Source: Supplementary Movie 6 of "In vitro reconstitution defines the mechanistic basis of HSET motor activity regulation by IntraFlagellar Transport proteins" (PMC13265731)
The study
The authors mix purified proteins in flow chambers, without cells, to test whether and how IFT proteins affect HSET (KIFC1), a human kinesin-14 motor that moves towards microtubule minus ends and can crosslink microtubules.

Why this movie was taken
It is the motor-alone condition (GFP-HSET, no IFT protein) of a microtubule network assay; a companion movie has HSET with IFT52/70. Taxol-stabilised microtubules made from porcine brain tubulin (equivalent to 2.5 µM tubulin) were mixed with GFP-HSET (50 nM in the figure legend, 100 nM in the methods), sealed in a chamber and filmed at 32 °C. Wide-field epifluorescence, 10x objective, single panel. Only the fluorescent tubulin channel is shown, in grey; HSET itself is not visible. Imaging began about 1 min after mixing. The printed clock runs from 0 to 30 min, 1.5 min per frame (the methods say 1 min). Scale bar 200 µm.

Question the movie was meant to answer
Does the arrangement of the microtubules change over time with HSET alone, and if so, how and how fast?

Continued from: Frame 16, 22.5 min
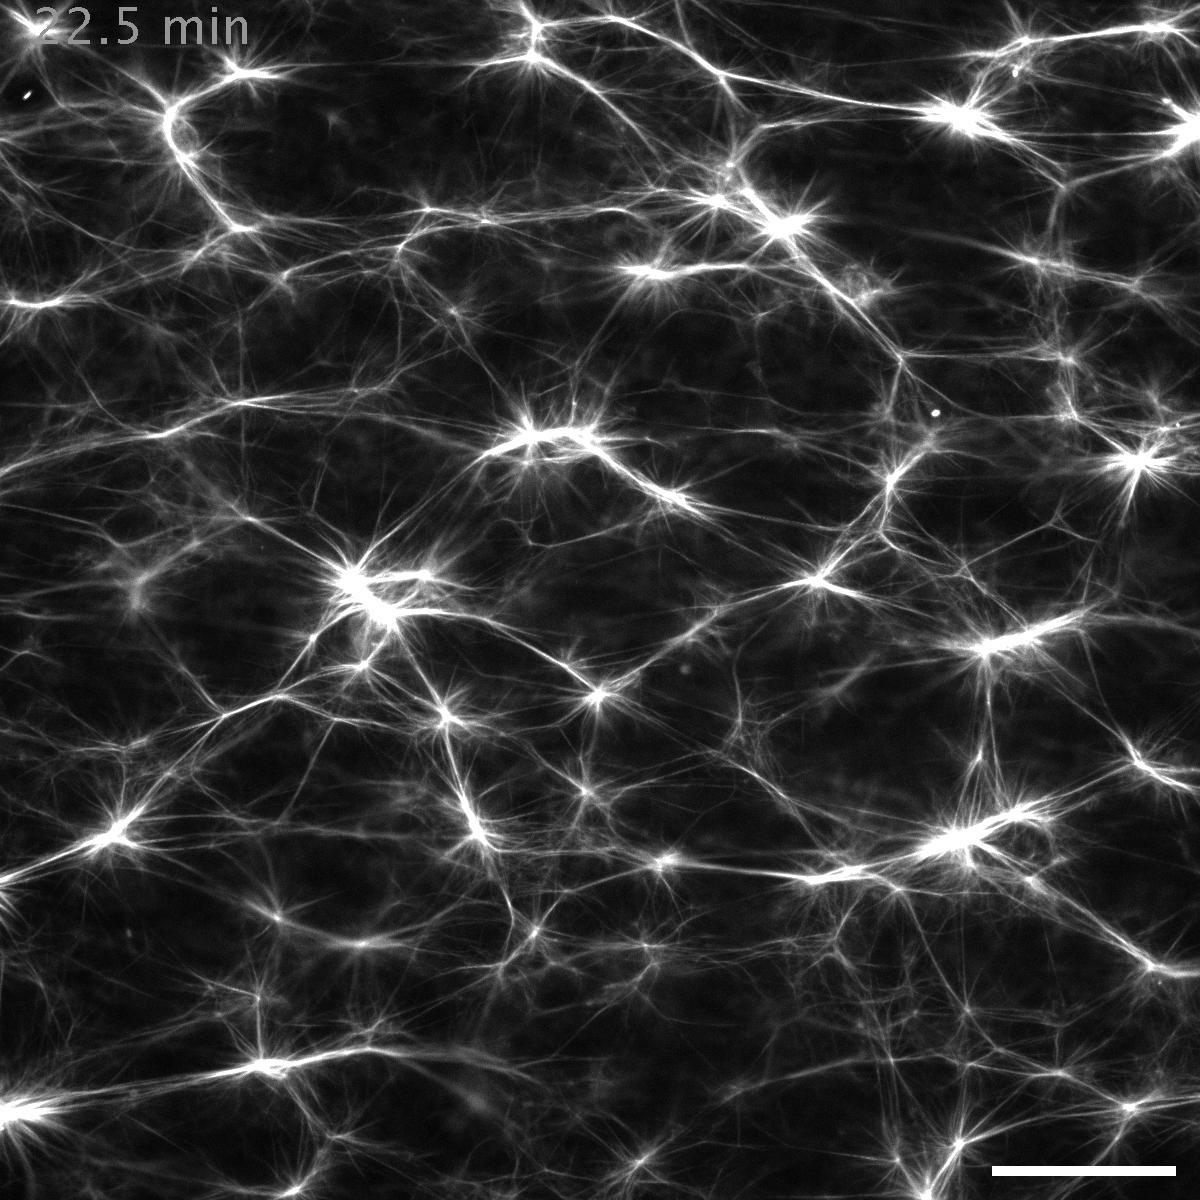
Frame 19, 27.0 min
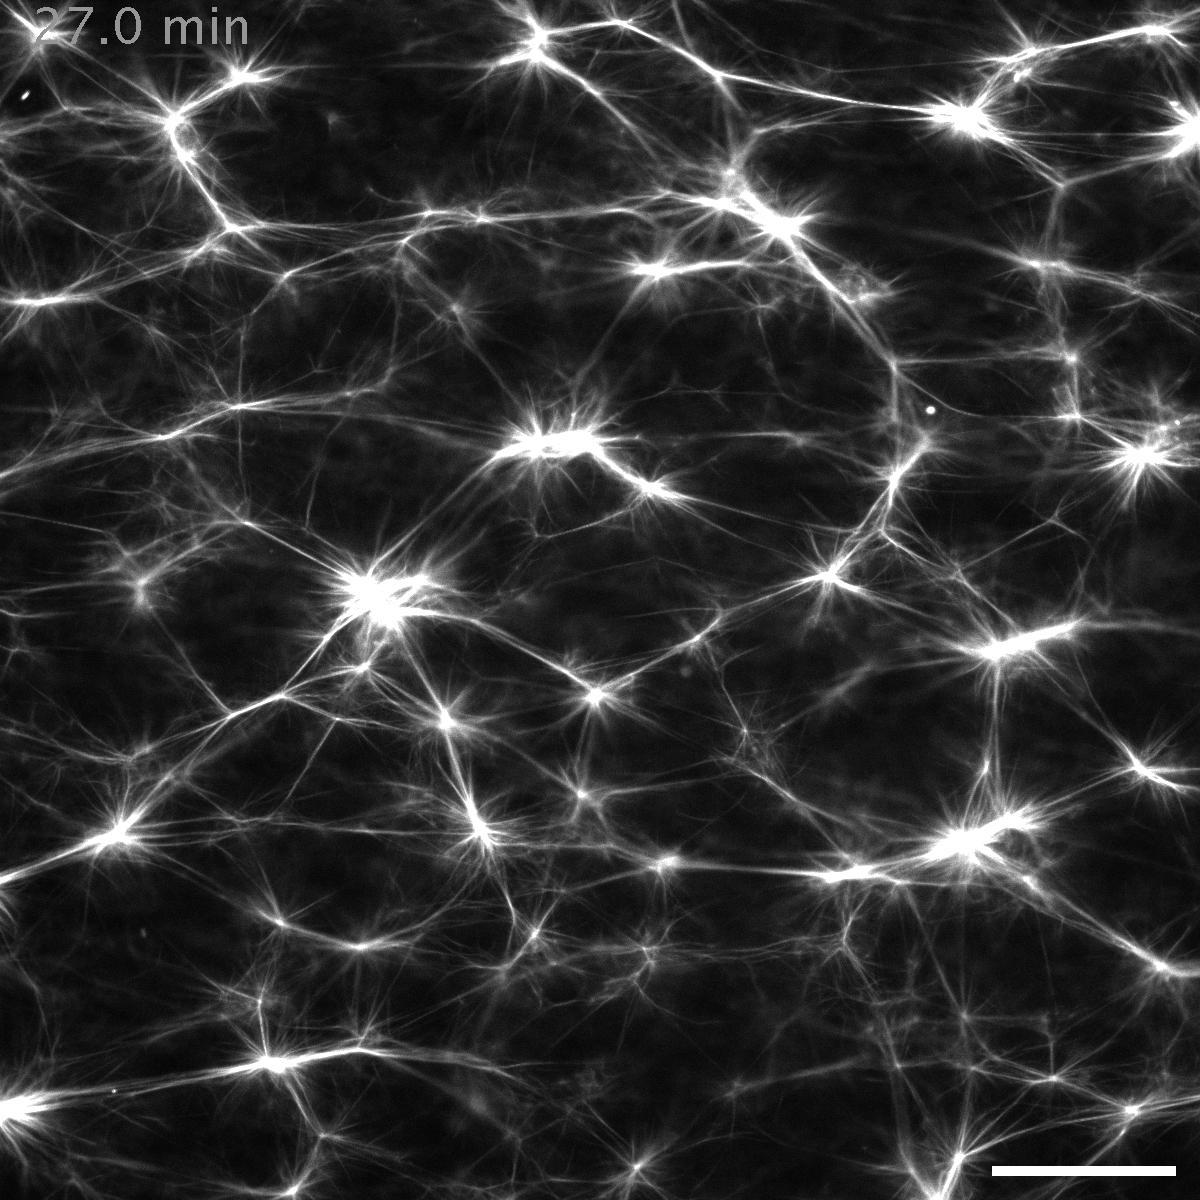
HSET is probably still drawing crosslinked microtubules end to end, so neighbouring foci now fuse or touch, becoming single aster-like nodes. The two dense ends left of centre become one focus ringed by straight filaments, and a pair of foci at the top edge, a little over 30 µm apart before, close until they touch. The central arch flattens as its parallel strands zip together, nearly closing the gap between them, and its far tip retreats a further 22 µm or so. The bar to its lower right shortens from its outer end, becoming stubbier.

The distance from arch tip to bristled node shrinks at nearly 7 µm/min, so force generation has not run down here. That rate may sum sliding along many overlaps, so it is not a measure of HSET's stepping speed. Across the field, however, filament motion has slowed to about 0.9–1 µm/min from 1.3 µm/min at its fastest, perhaps because little loose mesh or slack remains. A small focus below the centre gathers the loose mesh beneath it, so some recruitment continues. Long cables persist between nodes, most of which shift only slightly, so contraction remains local.

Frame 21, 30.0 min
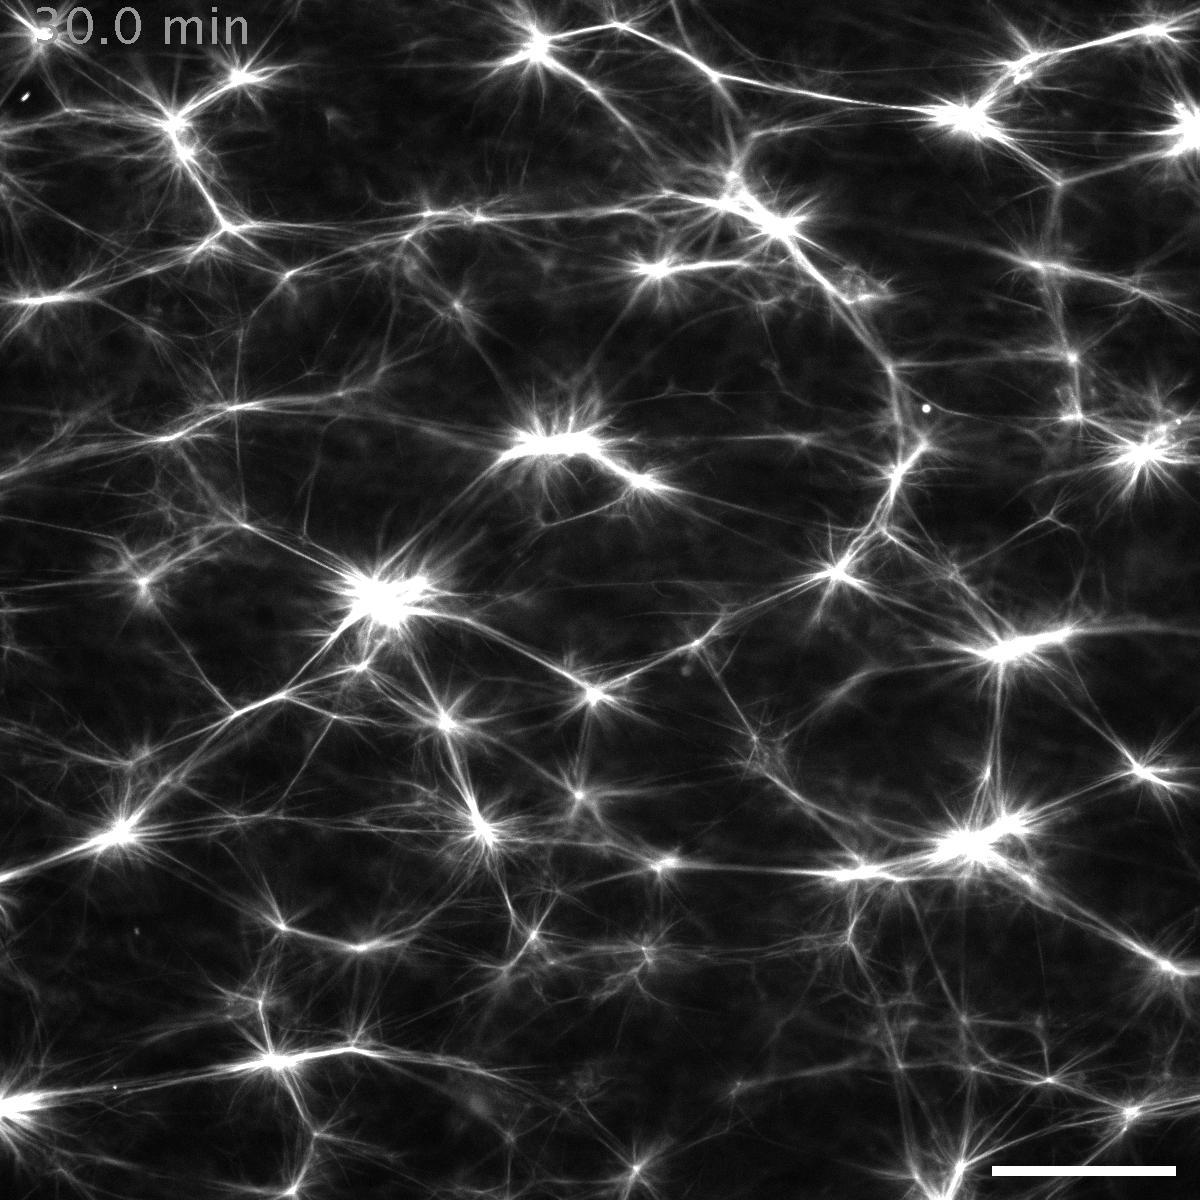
HSET is probably still shortening bundles and compacting the foci it has built, so the network is tightening but has not settled by 30 min. The fused focus left of centre rounds up into a compact aster, and the touching foci at the top edge become one. In the arch, the last gap between its strands closes to leave one bristled bar, whose length hardly changes. The arch tip keeps closing on the bristled node, by about 16 µm in 3 min, so this cable has not slowed clearly below its earlier 5–7 µm/min. The two lobes of the large lower-right node draw about 10 µm closer, and the bar beside it advances about 8 µm in the same direction. Elsewhere most nodes move only about 3 µm, and motion across the field is down to roughly 0.8 µm/min, a little over half its peak, probably because taut cables resist and little free mesh is left.

The movie shows that, with HSET alone, a diffuse mesh gradually becomes aster-like foci linked by taut cables, starting within minutes. The cables still span the field, so contraction remains local. Without a motor-free or ATP-free control here, HSET's role remains inferred.

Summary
HSET, a minus-end-directed kinesin-14, can crosslink microtubules and slide them past one another. Taxol limits microtubule growth and shrinkage, so the changes here are mainly rearrangements of existing filaments. At 0 min they form a disordered, curled mesh with uneven density and some sideways alignment. By 4.5 min, bundles straighten and local tangles tighten. By 9 min, nodes linked by taut bundles have formed, and by 18 min most mesh has been drawn into bristled foci and cables.

Bundles then visibly shorten. Left of centre, two dense ends roughly 75 µm apart at 9 min close at a steady 2.5–3 µm/min and form one aster-like focus by 27 min. Two foci on the right close from about 75 to 30 µm between 13.5 and 27 min. The central arch shortens faster, from about 220 to 125 µm between 13.5 and 30 min (5–7 µm/min). Minus-end gathering by HSET probably drives this, though neither motor nor polarity is visible. At 30 min, cables still span the field and some bundles are still shortening.

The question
Yes, the arrangement changes strongly with HSET alone: a diffuse mesh coarsens into aster-like foci joined by cables. Change is visible by 4.5 min, and nodes and cables are established by 9 min. Filament motion rises from about 0.6 to 1.3 µm/min, is fastest from about 7.5 to 15 min, and falls to about 0.8 µm/min by 30 min: slowing, but not stopped. Contraction is local, as most nodes move only a few micrometres per interval and the field as a whole does not shrink. In the companion movie with IFT52/70, peak motion is more than three times faster and large areas clear, so wider contraction would have been recognisable here.

The movie answers whether, how and roughly how fast the pattern changes clearly. It only partly answers the cause: the early speed-up and later shortening argue against loading flow or passive bundling alone, but motor-free and ATP-free controls are missing, and one field gives no measure of variability.

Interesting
1. Longer cables seem to shorten faster: the arch, starting at about 220 µm, loses 5–7 µm/min, while pairs of foci 75 µm apart or less close at about 3 µm/min. Sliding at many overlaps in series could add up, as in a telescope. Confidence is low to moderate, as only a few structures were followed. Track many bundles of different length while varying HSET dose, and cut opposing cables.

2. The initial mesh seems to set the final pattern. Foci at 30 min sit mostly where tubulin was already dense at 0 min, well above chance. Sideways alignment of the cables strengthens over the first 9 min rather than fading. Density and loading flow could therefore template the asters. Confidence is moderate. Repeat in other fields, and change the flow direction.

3. Aster-like foci from stabilised microtubules are not a given. In earlier work, HSET only bundled and slid preformed, non-growing microtubules, and needed free tubulin or artificial motor clustering to focus them into asters (PMC6037785). Some unpolymerised tubulin here, or clustered motors, might therefore help. Confidence is low, as neither is visible. Remove or add free tubulin, image HSET, and use polarity-marked microtubules to test whether minus ends meet in the foci.

